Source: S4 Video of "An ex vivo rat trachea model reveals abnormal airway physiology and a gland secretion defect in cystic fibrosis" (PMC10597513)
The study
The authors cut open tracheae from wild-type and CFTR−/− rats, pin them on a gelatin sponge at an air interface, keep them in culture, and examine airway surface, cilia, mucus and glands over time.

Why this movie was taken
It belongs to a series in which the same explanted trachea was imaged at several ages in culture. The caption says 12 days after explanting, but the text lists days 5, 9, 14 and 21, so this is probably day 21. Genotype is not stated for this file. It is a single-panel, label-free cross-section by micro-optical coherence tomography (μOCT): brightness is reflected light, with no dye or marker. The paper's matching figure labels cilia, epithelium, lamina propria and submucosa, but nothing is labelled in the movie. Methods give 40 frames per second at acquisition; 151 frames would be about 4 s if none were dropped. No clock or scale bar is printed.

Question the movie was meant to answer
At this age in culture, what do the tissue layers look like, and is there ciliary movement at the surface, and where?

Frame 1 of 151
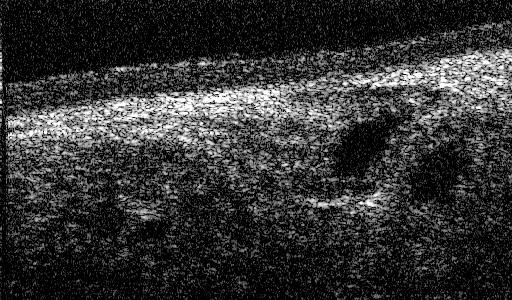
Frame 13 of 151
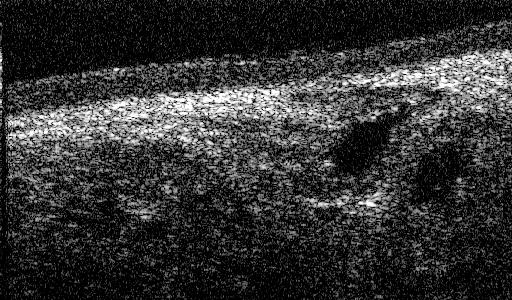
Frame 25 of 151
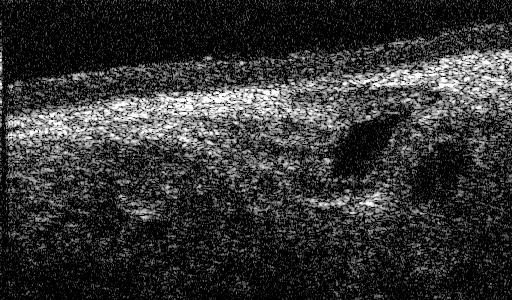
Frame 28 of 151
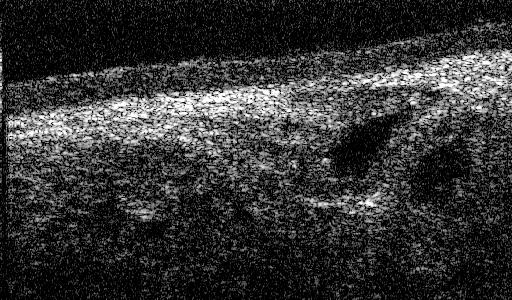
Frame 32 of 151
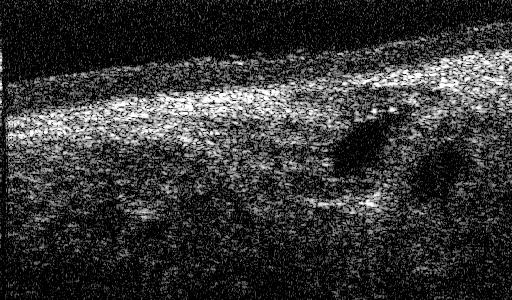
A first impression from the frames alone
Collagen may act as a stationary screen that reports beating of cilia too small to resolve. The notes record a pulse near 8.7 Hz in the lamina propria under one tuft for the whole movie, while its speckle pattern stays in place. Collagen cannot move that way, so light modulated at the surface is the simplest inference. If so, ciliary activity could be mapped from its shadow even where the cilia and any mucus are invisible. A rhythm held for almost four seconds would also mean a locally coherent ciliary group after weeks in culture. Single stills cannot prove the rhythm, and the rate assumes 40 frames per second.

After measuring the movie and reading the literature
Deep tissue flickers in time with surface cilia
In cross-sections of cultured rat windpipe, spots of stationary tissue below the lining flicker rhythmically, and at 47 of 79 such sites in six movies the flicker keeps time with the surface just above, most likely because beating cilia disturb the passing light rather than simply shading the tissue.

No movie I opened shows tissue with stopped cilia, so the cause here is inferred. Also, 27 of 79 rhythmic deep sites have no detectable surface partner.

The first reader's observation stands. Under the tuft, the lamina propria flickers at 8.74 Hz (assuming 40 frames per second), 21 null standard deviations above other frequencies, with nothing in the air above. It weakens in the last fifth of the movie. The image does not drift.

The tuft is one of 12 such sites in this movie and 79 in six. Narrow columns at various rates descend from the surface and fade with depth. In six of six movies surface and deep spectra match within a column better than between columns, and air does not. The stricter test, whether surface timing predicts deep timing better than at 95% of other columns, passes at 47 of 79 sites, against about four by chance. Matching by frequency strength alone passes at only 31.

'Shadow' is mostly the wrong word. A shadow would dim a whole column together, but neighbouring speckles change in opposite directions. In-phase change exceeds what random signs give at only 2 of 79 sites. I infer that moving cilia and liquid bend or delay the light, and fixed speckle turns this into flicker.

Real tissue motion is not fully excluded. A sideways or axial shift pattern exceeds its null at 12 of 79 sites, eight of them in the day-14 movie, where it explains up to a fifth of the excess. Beam deflection would look the same.

The claim that the screen reveals hidden cilia is weakly supported. At x=261 and x=339 the deep rhythm is clearer than the surface rhythm, but both sites do have a surface partner in timing. The unmatched sites might be hidden cilia, or cilia outside the plane; nothing here decides. A column about 12 um wide is about one cell, so no coordination between cells is needed.

The source paper's figures map or plot beat frequency at the surface and do not mention a deep rhythm. The nearest known effect is the OCT angiography tail under blood vessels (PMC8785979). What is left as new is a ciliary source with a beat rate and surface-locked timing. Unresolved cilia have been read from speckle at the surface before.

Cooling, energy depletion or fixation, with raw phase data, would decide between refraction, forward scattering and tissue strain.

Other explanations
1. Literal shadow: predicts whole columns brightening together in proportion to brightness. Brightness template explains 0-2% (14 column-frequency tests); in-phase part above random at 2 of 79. Main cause 10%; a 1-2% minor component is possible (day 14 x118 2.0%, x335 1.1%).
2. Tissue tugged mechanically: shift templates within null at 67 of 79, but above it at 12 of 79, especially day 14 (8 of 27), explaining 5-21% of excess at the sites I re-measured. Sub-pixel strain is not excluded. 15%.
3. Multiple-scattering tail interfering with static speckle: not separable from refraction here. Lumen spectra do not follow lamina propria and modulation rises from darkest to middle brightness before display clipping, so an additive tail alone is unlikely. Counted within forward scattering; alone 10%.
4. Vibration, electronics or axial side-lobes: air null in six of six movies, different columns at different rates. <2%.
5. Chance peaks: 0 of 2,880 air bins above z 6 in the main movie; individual weak sites (z 6-7) may still be chance. <1% overall.
6. Beating below the surface, e.g. a ciliated duct: possible for 18-19 Hz sites beside the day-9 pit, which lack surface partners at 217, 188 and 186 px. Not a candidate for locked sites.

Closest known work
Nearest: PMC8785979 (opened at passages), OCT angiography tails: static tissue below a vessel shows mixed static and dynamic signal because of multiple scattering by moving red cells. Same: a moving layer makes deeper still tissue look dynamic. Left as new: the mover is a ciliated surface, the flicker has a beat frequency and is timed to the surface.
PMC10708777 (opened at passages): attributes tails mainly to varying transmittance, a true shadow; our mixed signs differ.
PMC3553101 (opened at passages): founding micro-OCT airway method; periodic M-mode intensity at the cilia; no deep readout in passages.
PMC11444503 (opened at passages): micro-OCT Fourier and phase maps of cilia, including 0/180 degree coding; no deep readout in passages.
PMC4538602 (opened at passages): oviduct beat-frequency maps masked to cilia; no deep readout in passages.
PMC5678121 and PMC5561030 (opened at passages): unresolved cilia seen by speckle variance, and beat pattern by Doppler, at the surface itself. The idea of reading unresolved cilia from speckle is therefore known.
PMC7254351 (not opened; abstract): subtracts tails.

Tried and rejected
Whole-image drift or vibration: rejected (column-specific rates). Brightness template: 0-2%, rejected as main cause. Shift template: first 14 column-frequency tests within or near null; wider test found 12 of 79 above null, mostly day 14, so motion or deflection is no longer dismissed. Excess versus brightness: confounded by display clipping. Under-lumen bridge: raw correlations 0.46-0.82 vanish after whitening, 0.16 versus 0.06+/-0.14; inconclusive. First surface tracing failed in three movies; redone. First peak-matching null was too strict because it included other frequencies: 32 of 82 sites passed; same-frequency null gave 31 of 79, so spectral matching remains a minority. Selected-site timing test gave 10 of 12 above null p95, but the unselected test gave 47 of 79; the latter is used. A few locked sites may differ with band limits chosen (x248 fails in both, x135 failed).

